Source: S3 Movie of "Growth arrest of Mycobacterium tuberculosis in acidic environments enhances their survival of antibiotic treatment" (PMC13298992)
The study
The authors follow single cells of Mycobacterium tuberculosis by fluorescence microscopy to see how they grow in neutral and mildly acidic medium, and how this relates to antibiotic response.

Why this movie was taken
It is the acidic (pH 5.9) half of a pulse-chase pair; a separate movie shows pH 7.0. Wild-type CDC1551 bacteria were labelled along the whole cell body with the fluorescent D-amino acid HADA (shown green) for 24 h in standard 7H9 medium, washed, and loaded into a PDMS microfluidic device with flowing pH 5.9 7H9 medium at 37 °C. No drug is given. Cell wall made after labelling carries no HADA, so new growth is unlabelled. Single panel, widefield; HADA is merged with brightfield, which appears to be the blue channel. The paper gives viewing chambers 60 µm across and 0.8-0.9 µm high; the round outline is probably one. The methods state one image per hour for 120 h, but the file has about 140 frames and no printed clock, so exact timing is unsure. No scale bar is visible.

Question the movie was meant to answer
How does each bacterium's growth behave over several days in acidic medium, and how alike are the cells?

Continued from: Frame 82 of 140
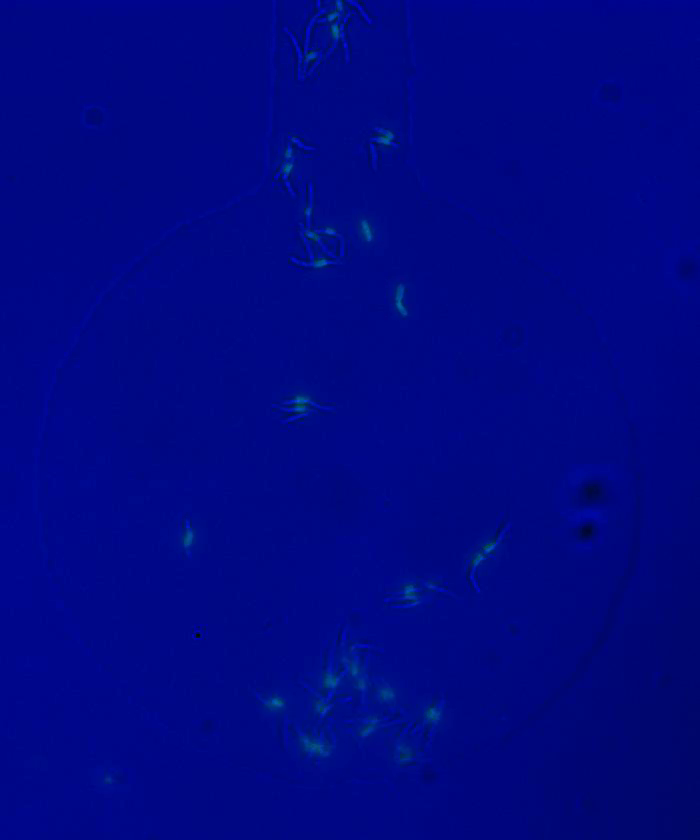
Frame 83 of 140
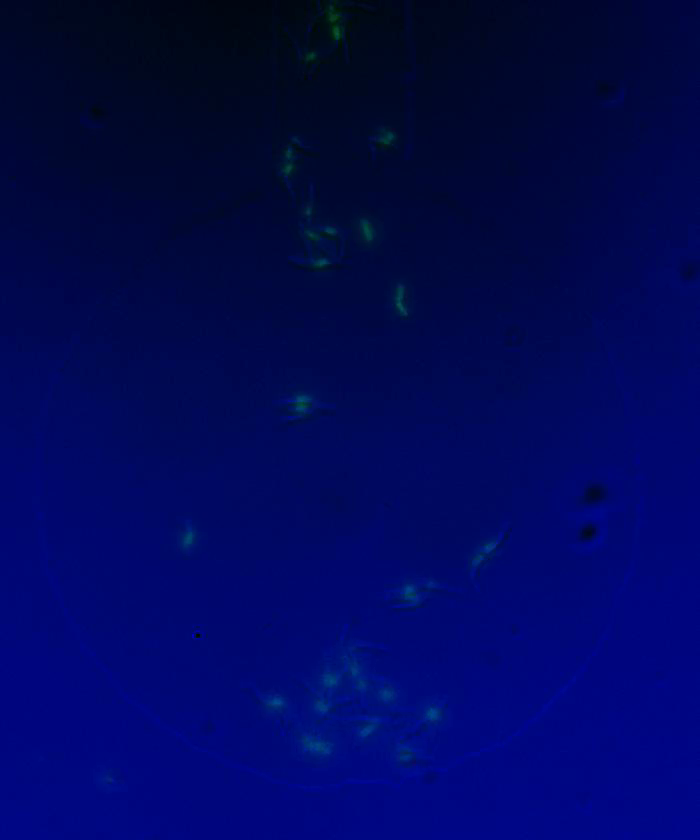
The bacilli show no resolvable growth, division or rearrangement over this single step, about one hour if imaging was hourly. HADA segments keep their positions and spacing in the inlet, the mid-chamber group and the far cluster, so the cells stayed in place and their old wall is still there.

The unlabelled arms seem to shrink or vanish, most strongly in the inlet, but this is not lysis or loss of new wall. Wall made during the chase carries no HADA and is seen only in brightfield, which has become dim and uneven here along with a focus change. The arms of the nearly straight pair and of the group before the far cluster are still faintly traceable in their earlier directions. The far cluster is too blurred to test further the division proposed there.

The straight rod and kinked pair remain labelled end to end at the same length, so their lack of detectable growth continues.

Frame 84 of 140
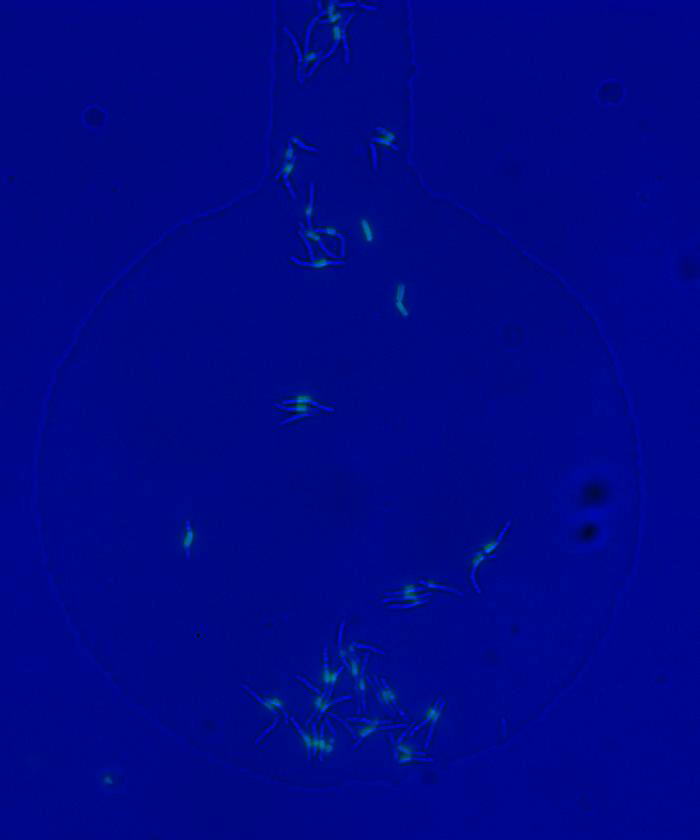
The growing bacilli came through the imaging loss intact, and some appear to have produced daughters with almost no old wall. The arms return in their earlier places, so this is restored focus and illumination, not an hour's growth. In the inlet pair nearer the straight rod, a rod about 3 µm long without detectable HADA now looks separate from the labelled segments. A similar rod lies beside the mid-chamber group's two HADA-bearing cells. Both probably arose when a cell divided within wall made at pH 5.9, leaving the old block with its sister. The far cluster's outermost arm is still roughly at right angles, supporting the division proposed there.

The dim cell by the chamber wall, its HADA now undetectable, has turned by nearly a right angle during the blurred frames but stays about 2 µm long. It is the original cell with faded label, not a newly made daughter, and it is free to be moved by flow.

The isolated cell keeps tips of about 1 µm at each end, unchanged for many hours, so its growth has nearly stopped without a division. The straight rod and kinked pair remain labelled end to end.

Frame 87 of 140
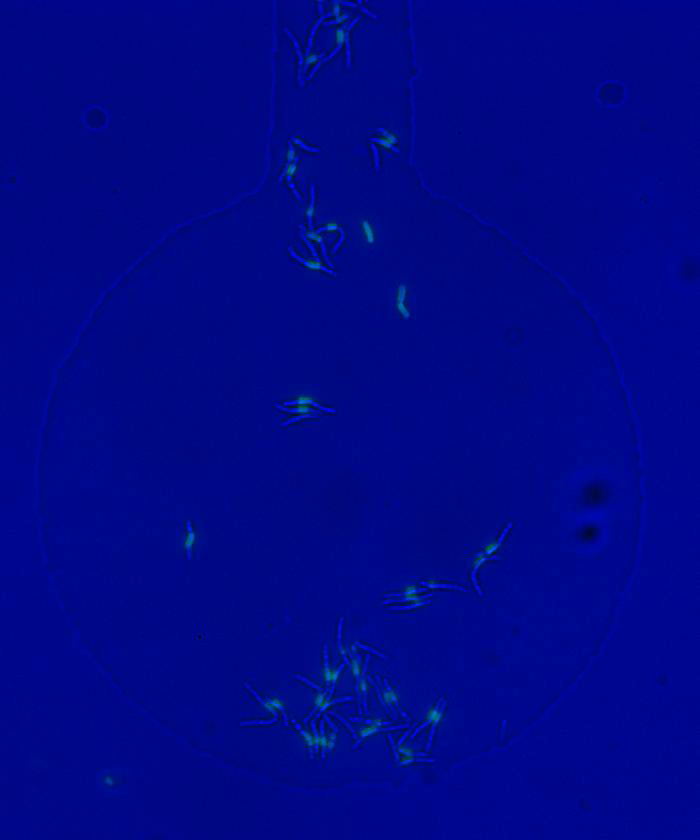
The growing bacilli reorganise faster than they elongate: over roughly three hours, if imaging was hourly, touching cells turn sharply while no arm lengthens resolvably. In the mouth group, the curved arm first comes away from its neighbour, opening the loop between them, and the lower HADA-bearing cell or pair then tilts by roughly 30°, mainly in one step. Slow growth against a neighbour had probably stored strain that was released as a contact slipped or a link gave way; no new septum is seen.

In the far cluster, the hinged unlabelled arm droops by only about 10° further, so it has largely settled near a right angle after its long turn, which still fits a split septum with a remaining hinge. The neighbouring long arm that slid past the joint now forms the cluster's outermost tip.

The isolated cell barely changes, and the straight rod and kinked pair remain labelled end to end.

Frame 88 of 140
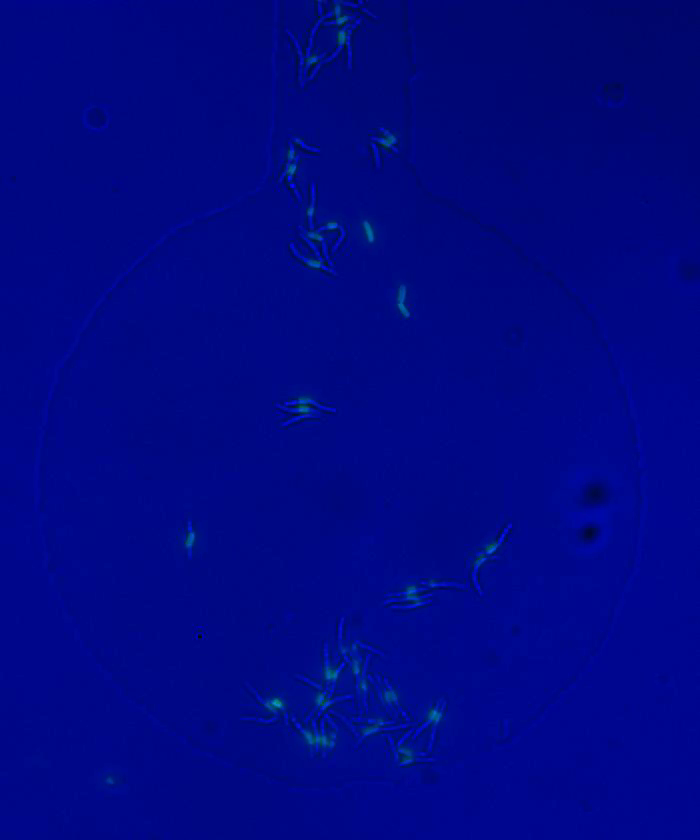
The bacilli show no resolvable growth, division or rearrangement over this step, about one hour if imaging was hourly. The tilted lower member of the mouth group holds its new position, so its turn was a brief adjustment between linked or touching cells, not continuous motion; the far cluster's hinged arm also stays put. Holding for one step fits strain already released, but does not tell a wall hinge from a simple contact.

Unlabelled arms look fainter, especially in the far cluster, because brightfield contrast and focus changed; they have not shortened. The HADA-poor cell by the chamber wall is fainter too but still in place.

The straight rod and kinked pair remain labelled end to end at the same length, still with no detectable new poles, while the isolated cell keeps its two tips of about 1 µm.

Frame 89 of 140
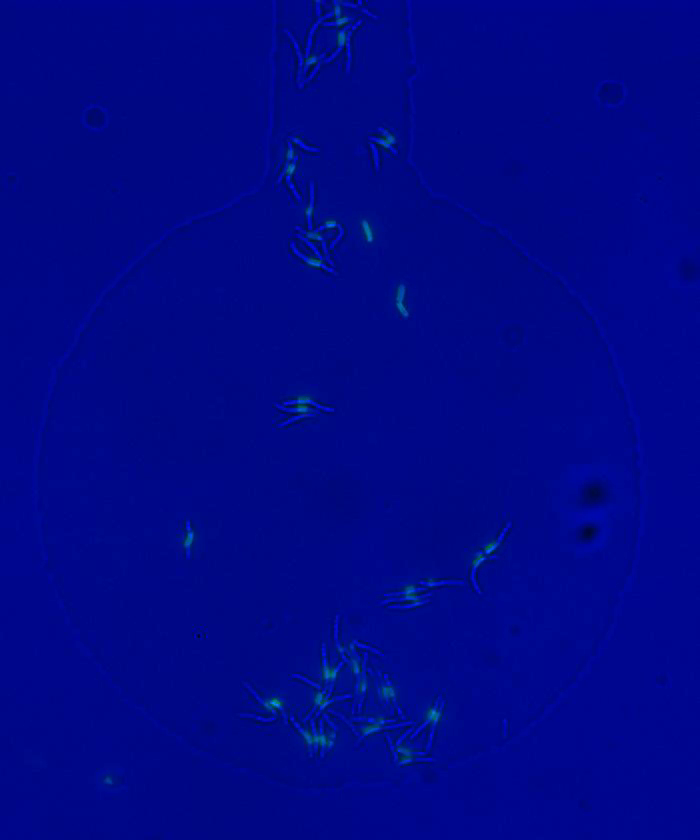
The bacilli show no resolvable growth or division over this step, about one hour if imaging was hourly. With focus back, the HADA-poor cell by the chamber wall is sharp again in the same position and orientation and still about 2 µm long. Its faint label was lost earlier without lengthening, so absence of HADA does not by itself prove that a cell is made of new wall.

In the inlet group nearest the straight rod, the unlabelled rod again has a distinct outline beside its HADA-bearing neighbours. There the arm was seen to grow out from a labelled block before it bent away, which supports, without proving, the earlier reading that division within wall made at pH 5.9 left the old block with a sister.

The far cluster's hinged arm and the tilted lower member of the mouth group hold their positions, so those joints or contacts remain quiet. The straight rod and kinked pair stay labelled to sharply defined ends, again showing no detectable new poles.

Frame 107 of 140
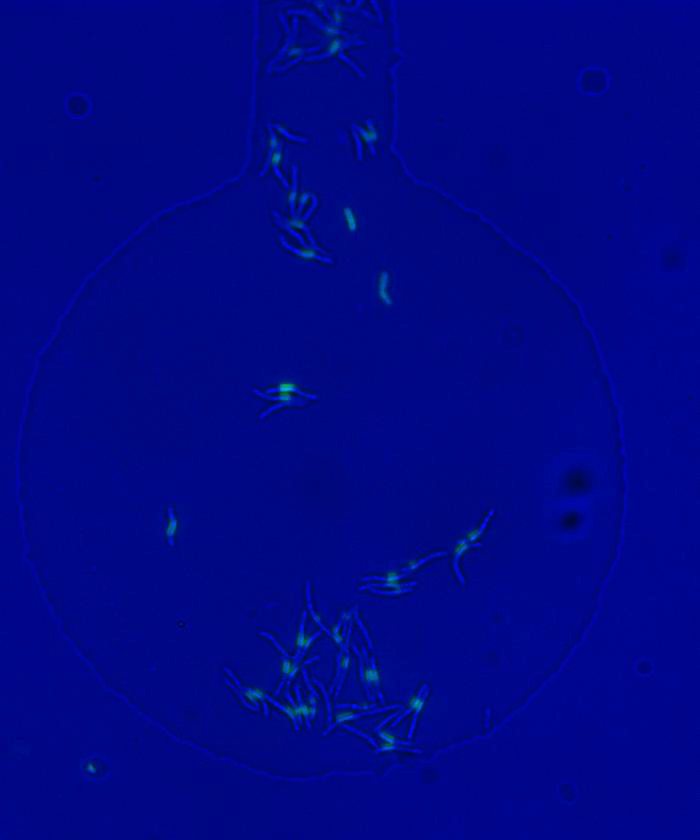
The growing bacilli now elongate unequally over roughly 18 hours, if imaging was hourly. In the inlet group beside the mouth, the HADA-free arm that bent away earlier lengthens from about 3.3 to 4.1 µm, so a daughter built mostly at pH 5.9 is itself growing, probably at about 0.04 µm per hour. The pair that stayed nearly straight gains almost nothing and the isolated cell stays near 3.6 µm.

Chains also bend and slip. In the far cluster, an unlabelled arm keeps pointing away until the last step, when it and the HADA-bearing cell at its base swing together by roughly 45-50° and the arm comes to lie beside a neighbour. So abrupt a turn is release at a joint or contact, not polar extension. In the mouth group, the curved arm folds into a tighter hairpin, bringing two HADA blocks side by side. The outer arm of the group before the cluster pivots more gradually, by about 15-20°. Slow growth among tethered neighbours probably drives much of this, with flow contributing.

The mid-chamber HADA brightens with sharper focus; without label, it cannot reflect new incorporation. The straight rod, the kinked pair and the HADA-poor cell by the wall do not lengthen, so their non-growth persists.

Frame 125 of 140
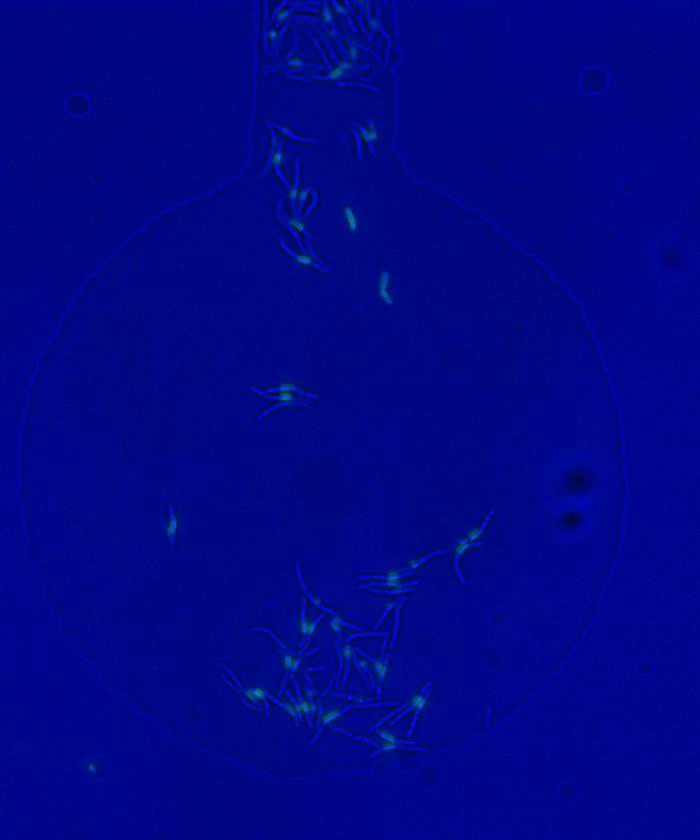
The far cluster is spreading as its bacilli slowly lengthen against one another, while more bacilli crowd into the inlet. On the cluster's chamber-facing flank, arms lying nearly parallel spring apart by almost 3 µm in one step about three hours into the interval, if imaging was hourly. They open into a triangle over the next several hours, as two neighbouring HADA blocks at their base part by about 1.5 µm, and then hold. This probably releases strain at a joint or contact; flow may help, and no septum is resolved. The cluster's long outer arm moves outward by about 2 µm together with its HADA block, so it was mostly pushed rather than extended at its tip.

The inlet pack advances by about 3 µm and its total HADA roughly doubles. HADA blocks cannot be made during the chase, so much of this increase is arrival from outside the view, by flow or upstream crowding, although local growth may contribute. Beside the mouth, the HADA-free inlet daughter reaches about 5 µm, so elongation continues in some cells.

The mid-chamber HADA drops abruptly without shrinking, fitting focus rather than wall turnover. The isolated cell does not extend resolvably. The straight rod and kinked pair remain labelled end to end.

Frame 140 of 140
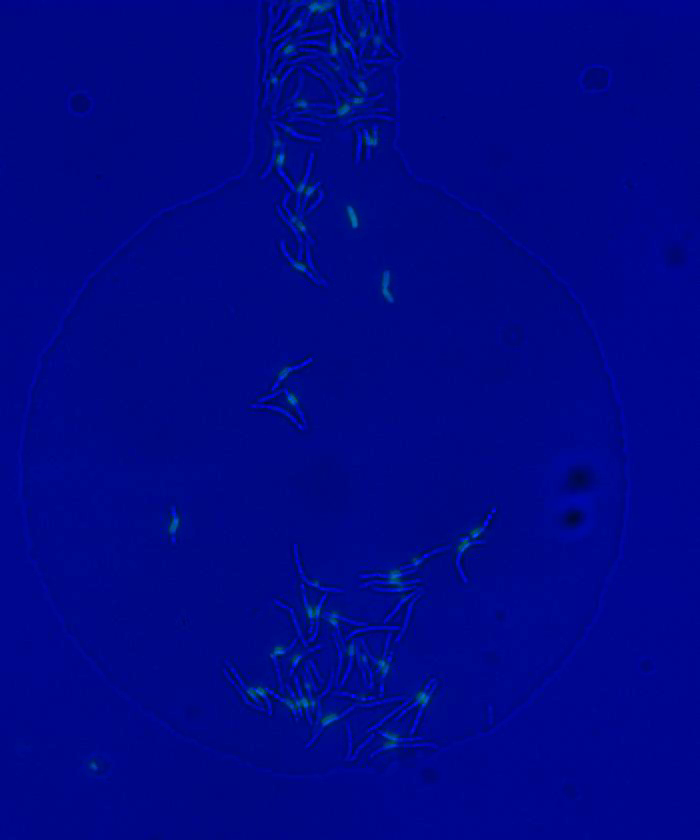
The growing bacilli break contacts with one another near the end of the chase, and one probably completes a division in wall made at pH 5.9. The mid-chamber group holds its shape at first, then abruptly splays: its two HADA blocks move from about 1 µm to nearly 3 µm apart as one cell swings away. The other HADA-bearing cell, almost straight at that moment, then bends at a single point beside its HADA block, to about 40° within two hours, if imaging was hourly, and about 80° by the end. The bend sets off a HADA-free piece about 2-2.5 µm long, and the older unlabelled rod follows the other half. A fixed, steadily sharpening corner fits V-snapping with a retained hinge better than a bent rod, although no septum is resolved. Later, two neighbouring HADA blocks on the far cluster's flank also part by about 2 µm, without resolvable elongation.

The inlet pack advances roughly 4 µm with its HADA blocks keeping much of their arrangement, fastest late in the interval. This strengthens the case for crowding or flow from upstream.

The isolated cell ends undivided at about 3.7 µm, and the straight rod and kinked pair end the movie labelled end to end. At pH 5.9, then, most chamber bacilli kept adding polar wall, one more than doubled in length and then stalled, and a few never detectably grew, although viability was not tested.

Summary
*M. tuberculosis* extends its wall near the poles, so bacilli growing after the pulse leave their HADA-labelled wall as a fixed block between unlabelled ends. Times assume hourly frames, and sizes a 60 µm chamber. By about 10 h at pH 5.9, several rods kinked into V-shaped pairs, probably finishing septa already under way and staying joined by a wall hinge; some pairs drifted without coming apart. Unlabelled tips appeared at their outer, old poles at about 10 h and became long arms by 28 h. Short stubs at the newer poles followed by about 40 h. The isolated cell grew at both ends from the first hours, from about 1.5 to 3 µm by 25 h and 3.7 µm by 45 h, then stalled undivided. From about 50 h, sharp, lasting bends beside HADA blocks set off HADA-free rods in an inlet pair, the far cluster and, after 128 h, the mid-chamber group. These are probably divisions in new wall, although no septum was resolved. Linked bacilli also swung, slipped and splayed as joints or contacts released strain, with flow contributing. After about 105 h the inlet filled, partly with labelled bacilli arriving from upstream. A straight rod and a kinked pair stayed labelled end to end throughout. A dim cell by the wall lost its faint label without growing.

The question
The movie answers partly. Most chamber bacilli grew at pH 5.9, slowly, and in joined sisters unequally at their two poles (frames 11, 29, 41 and 72), but they were not alike. The isolated cell more than doubled and then stalled (frames 29, 51 and 140), some HADA-free daughters went on lengthening late (frames 107 and 125), and the straight rod and kinked pair never detectably grew (frames 1, 41 and 140), despite sharing the chamber with growers. Non-growth is not specific to acid: in the pH 7.0 movie, too, a rod keeps its full label beside dividing neighbours for at least 100 frames. Growth rates and lineages can be read for only a few cells, because of crowding, bending, focus changes and uncertain timing.

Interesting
1. The kinked pair separated by about 9 h, yet neither sister detectably grew. Finishing a septum may not require the capacity for sustained growth. Lack of visible growth is clear; viability is unknown. Test with membrane-potential or ATP reporters, then return to pH 7.0.

2. Growth slows in some cells but not all. The isolated cell plateaus from about 45 h. The nearly straight pair spans about 3 µm at first, 7 µm at 40 h, 7.7 µm at 52 h and only 8.5 µm at the end. A HADA-free inlet daughter instead grows from about 2.7 µm at 56 h to 5 µm at 125 h. In other work, media with glycerol and glucose arrest *M. tuberculosis* below about pH 5.8 unless other carbon sources such as oleic acid are present [PMC11708021], so pH 5.9 may sit near a threshold that cells cross differently. Device conditions or imaging stress could also contribute: one isolated pH 7.0 lineage is about as long at 52 h and itself slows after about 106 h. Confidence is moderate. Test by tracing many isolated lineages at both pH values, varying light dose and carbon source.

3. Old poles appear to start first, with new poles delayed by roughly a day. New poles may need time to assemble growth machinery; in *M. smegmatis*, LamA recruits wall-building proteins to the old pole [PMC9678360]. Confidence is moderate for joined sisters, but the isolated cell grew almost equally at both ends. Test with sequential D-amino-acid colours and a tagged polar protein such as Wag31 at both pH values.

